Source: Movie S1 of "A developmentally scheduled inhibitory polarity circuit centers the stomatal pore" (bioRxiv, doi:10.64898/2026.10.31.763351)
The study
The authors use live confocal imaging, mutants and relocalized proteins in Arabidopsis thaliana to ask how the pore between two sister guard cells is positioned. A guard mother cell (GMC) divides symmetrically into two guard cells, which share an inner (ventral) wall. OPL2 is a polarity protein with no transmembrane domain.

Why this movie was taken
It follows cortical microtubules and OPL2 together in one developing stomatal cell, starting at the GMC stage. Single panel, two colours overlaid. By the colours of the paper's related figure, magenta is OPL2 and white/grey is microtubules; the movie itself carries no labels. The fluorophores are probably OPL2-VENUS and mCHERRY-TUA5, and the plant probably has no polarity manipulation, but the caption does not say. Frames are 10 min apart according to the caption; there are 18 frames, no printed clock and no scale bar. Whether the tissue is cotyledon or young true leaf is not stated.

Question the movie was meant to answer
Where are OPL2 and microtubules in the cell over this period, how do their distributions change, and how do they relate in space and time?

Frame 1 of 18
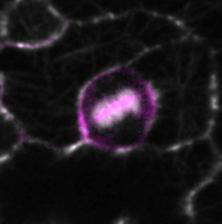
In the leaf epidermis, a guard mother cell (GMC) divides once, symmetrically, and its two daughters become guard cells. Their shared ventral wall later separates locally to open the pore. A plant cell builds such a wall from the inside out: after mitosis, the phragmoplast, two opposed sets of microtubules, guides vesicles to a midline where they fuse into a cell plate, which grows outward to the parental wall. In guard cells, cortical microtubules later help pattern wall deposition. The experiment asks where OPL2 sits through this sequence. Because it has no transmembrane domain, it must be held at membranes by lipids or partner proteins.

The GMC is probably already in cytokinesis. A thick microtubule band crosses its middle without reaching the cortex, and OPL2 is concentrated along the band's core with microtubules fringing both faces, as expected of an early phragmoplast around a cell plate. The dark zones flanking it are probably the daughter nuclei; without a DNA marker, a late spindle cannot be fully excluded. OPL2 also lines the GMC periphery unevenly, strongest on two opposite flanks, roughly where the band's ends point. Neighbouring pavement cells keep fine interphase microtubule arrays and show little OPL2, consistent with expression restricted largely to the stomatal lineage.

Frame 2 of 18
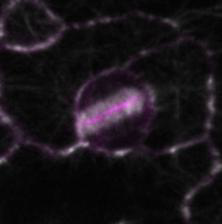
The GMC is building its dividing wall outward: the phragmoplast has lengthened by about half and now meets the parental cortex at one end, while the other still stops just short. Such lopsided arrival is known from Arabidopsis roots, where the plate attaches on one side first (PMC10355833). Growth sideways to the cortex, with a thin line forming along the midline, is what a phragmoplast does and a spindle does not, so the late-spindle alternative in the first note is now very unlikely. Microtubules lie on both faces of that line, although their two opposed sets are not resolved as separate layers. They remain across the middle but look denser toward the ends, probably because polymer is starting to turn over from the centre toward the growing margins.

OPL2 has sharpened from a broad core into a thin line along the midline, where the cell plate should be. It probably arrives with, or binds to, fusing plate membrane. The two strong flanks of peripheral OPL2 have faded. OPL2 may be shifting to the plate, but overall signal also dropped, so turnover or weaker imaging could contribute.

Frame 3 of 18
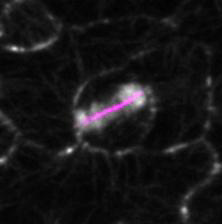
The phragmoplast is shifting from the plate's centre to its margins, which supports the turnover suggested in the previous note. Microtubules have thinned along the middle of the GMC and now concentrate at the two ends. There they can keep delivering vesicles to the growing edge while the older, central plate matures. The end that has not reached the cortex carries the larger cluster, as expected if more plate remains to be built there, and in these 10 minutes it closed roughly half of its remaining gap.

OPL2 has become a strong, continuous line along the plate, including where microtubules have thinned. Dense local microtubules therefore seem unnecessary to hold it there; it more likely binds plate lipids or membrane partners. OPL2 is now almost undetectable at the GMC periphery, so its preference for new membrane over parental membrane has sharpened. Faint OPL2-channel signal also vanished from neighbouring cells, so display scaling may exaggerate the peripheral loss.

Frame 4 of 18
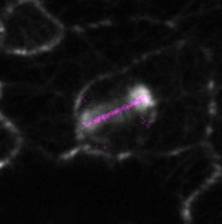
The GMC has nearly finished its dividing wall, and the phragmoplast is now strongly one-sided. Microtubules have become sparse along the plate's middle. At the end that arrived first they have thinned too, but a diffuse remnant there is still denser than the middle, so disassembly at that end is under way rather than complete. At the late end they form one compact, bright cluster that now touches the parental cortex. This fits polymer being lost where construction is done and kept where a last gap needs vesicles. The OPL2 line fades inside that cluster, so fusion there may be incomplete, although the colour signal is too coarse to place the line's tip.

OPL2 still runs along the whole plate, although most of it now lacks dense microtubules, strengthening the view that membrane, not the phragmoplast, retains it. The line is dimmer and grainier, and faint OPL2 flecks appear near the GMC periphery. They may be residual protein rather than a real return. A neighbour's cortical array has also disappeared, suggesting a focus shift that could contribute to the dimming.

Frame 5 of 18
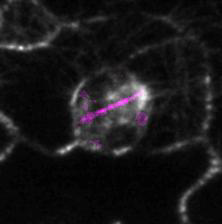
The GMC has probably closed its last gap, making two young guard cells. At the late end, the compact phragmoplast remnant has flattened into a band against the parental cortex, and the OPL2 line runs up to it. At the end that attached first, the diffuse remnant has now gone, so dismantling follows the order of attachment. Diffuse and patchy microtubule signal has returned on both sides of the plate. This is probably tubulin released from the phragmoplast, plus new microtubules growing around the daughter nuclei; in Arabidopsis roots, nucleation factors gather around the nuclei late in cytokinesis, before the new cell edges and cortex regain them (PMC3212562). A focus change could contribute, since other cells also look different.

OPL2 stays along the new ventral wall, somewhat brighter in its middle, where no dense phragmoplast remains, so it has outlasted the structure that built the wall. The OPL2-channel flecks I called possible residual protein have become clearer in much the same places. They are rounded bodies lying inside the cortical microtubules rather than a line at the membrane, so plastid autofluorescence is a likelier explanation than OPL2 returning to the periphery.

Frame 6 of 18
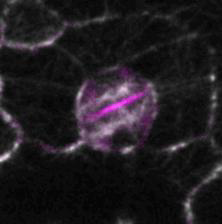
The two young guard cells have dismantled the phragmoplast: the bright band at the late end is gone, leaving only cortex-like signal there, so the wall is very probably attached at both ends. Most interior microtubule signal now forms two bands, one in each daughter, running roughly parallel to the ventral wall but separated from it by narrow, depleted strips. They are probably microtubules and free tubulin in cytoplasm around the daughter nuclei, a stage between disassembly and a new cortical array. A dense array has not yet formed along the ventral wall.

OPL2 remains on that wall where microtubules are sparse, so neither the phragmoplast nor a dense array seems needed to keep it there. It is strongest over the central stretch and tapers toward both ends, a bias worth following because the pore normally opens centrally. OPL2-channel haze has risen in both daughters, but neighbours' outlines are tinted too, so scaling or bleed-through is likelier than OPL2 returning to the periphery.

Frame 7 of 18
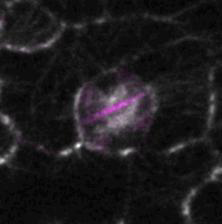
The two young guard cells are drawing their interior microtubules toward the middle of the shared wall. The long, separate bands of the last note have become shorter, broader masses, one in each daughter, facing each other across the central stretch. They have largely filled the depleted strips there, while the wall's ends remain microtubule-poor. The signal is still mostly diffuse, so it probably combines free tubulin with microtubules in cytoplasm around the nuclei. In young guard cells, microtubules are known to gather at the central ventral wall and radiate from it; this may be an early step, though nuclear movement or a focus shift could also contribute.

OPL2 remains on the wall, strongest centrally, beside these masses. It was enriched there before they closed in, so it could help mark the site, but sequence alone does not show recruitment. The line is dimmer, and OPL2-channel haze fell in both daughters and neighbours alike, further weakening the idea of a peripheral return.

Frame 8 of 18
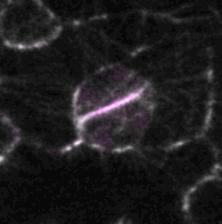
The two young guard cells have built a dense microtubule array along their shared ventral wall, the step still missing in frame 6. Within 10 minutes the diffuse interior masses have largely gone, leaving only faint strands, and microtubule signal now coincides with the OPL2 line. Tubulin from the interior pool was probably repolymerized at the cortex, by new nucleation at the wall or by capture of microtubules growing from around the nuclei. A focus shift may exaggerate the switch, but neighbouring cells changed much less. The two daughters' arrays are too close to separate here.

OPL2 was on this wall throughout the microtubule-poor phase, so it precedes the array and could help organize it, though this order does not prove it. The match is incomplete: microtubules are as dense at the first-attached end as at the centre and weaken only near the late end, whereas OPL2 tapers toward both. The array therefore spans nearly the whole wall, so the central gathering I suggested in frame 7 was at most transient and not yet a pore-centred focus.

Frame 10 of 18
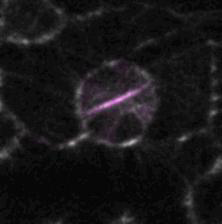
The young guard cells are now narrowing the ventral array toward the middle of their shared wall. Ten minutes ago the array had become even and reached both wall ends; it has since thinned at both ends together, so its dense part covers about two thirds of the wall. The whole image has dimmed by roughly a third, but the centre lost only about a fifth of its signal and the ends about half, so local disassembly or redistribution is likely, with a focus shift contributing. This is closer to the pore-centred focus that was missing in frame 8.

OPL2 still peaks centrally, so the two distributions now match better: both taper from the middle over a similar length, and faint OPL2 continues into the wall ends. The microtubules have thus come to resemble the pattern OPL2 already had. OPL2 could help stabilize or nucleate microtubules where it is most abundant, but co-localization cannot show that.

One daughter shows two dark, rounded compartments separated by a strand of cytoplasm. They are probably vacuoles. A dark body was already visible in this daughter in frames 5 and 6, so a focus change is at least as likely as new expansion.

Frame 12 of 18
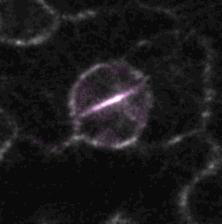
The young guard cells have concentrated microtubules over the central stretch of their shared wall, where the pore would be expected, making this the clearest centred focus so far. The build-up was not gradual: the array was still dim and patchy 10 minutes ago, then the centre brightened sharply and thickened into a tapered bar, while the wall ends stayed microtubule-poor. The outer cortex is only slightly crisper, so better focus alone is unlikely to explain the gain. New nucleation, bundling or stabilization at the central wall could each produce it.

OPL2 peaks over the same stretch and still extends faintly into the ends. Both signals are now near display maximum there, so their fine order and relative amounts cannot be read. OPL2's central bias came first, which fits a role in positioning microtubules but also fits both following a shared cue.

Faint signal spreads from the bar into both daughters, perhaps the start of radiating microtubules. Distinct filaments are not resolved.

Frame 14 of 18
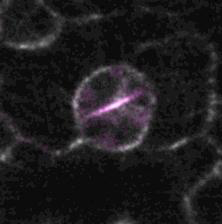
The young guard cells are keeping their microtubule focus at the centre of the shared wall rather than rebuilding the wall-long array of frame 8. The focus has persisted for 20 minutes, so it is probably a maintained organizing site rather than a passing cluster. Individual microtubules there may still turn over quickly.

OPL2 also peaks centrally but reaches farther along the wall. Its ends now stand out as OPL2 with little microtubule signal, so OPL2 alone does not seem sufficient for dense microtubules; local abundance or another factor may matter. The central microtubule signal dimmed slightly in the last 10 minutes, which could be modest turnover or focus.

Faint microtubule-channel signal now fans from the centre into both daughters, with a strand toward the outer cortex in one. This modestly supports radiating microtubules, but cytoplasm between vacuoles containing free tubulin could look similar. Rounded OPL2-channel bodies near the periphery are again clearer, still fitting plastid autofluorescence. No pore opening is visible.

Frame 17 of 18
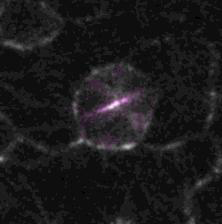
The young guard cells have drawn their microtubule focus in further: dense signal now covers about a third of the shared wall, down from a little under half in frame 14, and the focus has lasted about 50 minutes. The microtubules brightened and dimmed again over this interval without leaving the centre, so the small loss noted in frame 14 was probably fluctuation. That persistence supports a maintained site.

OPL2 remains strongest around the focus, with faint tails toward both wall ends. Its strong stretch looks shorter than in frame 14, but it is about as long as it already was in frames 10 and 11. Near-saturated signal in between and general dimming, including in neighbouring cells, prevent reading this as true tightening.

The microtubule array has therefore kept narrowing within an OPL2 domain of roughly stable length. This would suit OPL2 marking the region and something further, such as bundling or a central peak in OPL2, sharpening the focus, but a shared cue remains possible. Diffuse microtubule-channel signal still surrounds the focus without resolved radiating filaments, and no pore opening is visible.

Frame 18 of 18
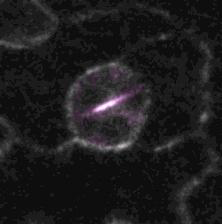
The young guard cells end the movie still holding dense microtubules at the centre of their ventral wall, now for about an hour. The focus looks brighter and thicker than 10 minutes ago, but the guard cells' outer cortical outlines brightened at least as much, so better focus or signal could explain the gain. Microtubules stay sparse at the wall ends, so the central restriction is holding.

OPL2 remains strongest over the same stretch, with faint tails reaching farther toward both ends than the dense microtubules do. Near-saturated signal hides any fine change in its length.

The strand running from the wall toward one daughter's outer cortex carries both channels and ends at a probable plastid, so it looks more like cytoplasm between vacuoles than the radiating microtubules suggested in frame 14.

No pore is visible, so the centre is marked before any opening. Overall, OPL2 occupied the wall first and microtubules focused later; testing whether OPL2 instructs them requires perturbation.

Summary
A guard mother cell divides by building a cell plate outward along a phragmoplast. Its daughters, the young guard cells, then reorganize microtubules along their shared ventral wall. At 0 min OPL2 lined the cell periphery and filled the core of a probable early phragmoplast. By 10-20 min OPL2 had sharpened into a line along the plate, while peripheral signal faded and microtubules shifted to the plate margins. One end reached the parental cortex first; the other kept a compact microtubule cluster until about 40 min, and attachment was probably complete by 50 min. OPL2 stayed on the wall, strongest centrally, while microtubules were sparse there and diffuse signal gathered in both daughters (50-60 min). A microtubule array spanned nearly the whole wall at 70 min and all of it at 80 min. It then thinned at both ends to about two thirds of the wall (90 min), gave a clear central focus under half the wall long at 110 min, and ended near one third (160-170 min). OPL2 kept faint tails toward both ends. No pore opened.

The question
The movie answers this partly. It clearly shows the order in this cell: OPL2 moves from periphery and phragmoplast core to the plate (frames 1-4), remains while microtubules are sparse on the wall (frames 5-7), then is joined by a wall-long array (frames 8-9) that narrows to the centre (frames 10-12) and stays there (frames 14-18). OPL2's central bias, visible by frame 6, precedes the microtubule focus. The two overlap centrally, but once the focus forms OPL2 reaches farther along the wall. This movie does not show whether OPL2 positions microtubules, whether both follow a shared cue, or whether the focus predicts the pore. Another movie of the study (S3), in which OPL2 is relocated to an outer membrane, shows microtubules building up at that patch while the sister cell's outer wall stays unchanged, which favours OPL2 acting upstream. One cell, focus changes and near-saturated signal limit the comparison here.

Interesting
1. The plate attached one side at a time, and the late end kept a phragmoplast cluster for roughly 20 minutes. Unilateral attachment is known in Arabidopsis roots (PMC10355833). Neighbour contacts or nuclear position could bias which side is first. I am confident of the asymmetry here, but not that it is general in GMCs. Imaging many GMCs in 3D with a membrane marker would test it.

2. Peripheral OPL2 was strongest on two flanks near the future attachment sites, then faded. It could mark the division site or be a passing pool. Confidence is low: the two peaks lie close to the axis of the band, but this comes mainly from one frame. Imaging from before mitosis with a division-site marker such as POK1 or TAN1, plus photoconversion of peripheral OPL2, would separate these.

3. The microtubule focus arose by narrowing of a wall-long array, inside an OPL2 domain whose length did not measurably change afterwards. This suggests selective nucleation or stabilization at the centre. Confidence is moderate for the narrowing, since part of it coincides with a focus shift, and low for the mechanism. Tracking EB1 and γ-tubulin on the wall in 3D, with and without OPL2, would test it.

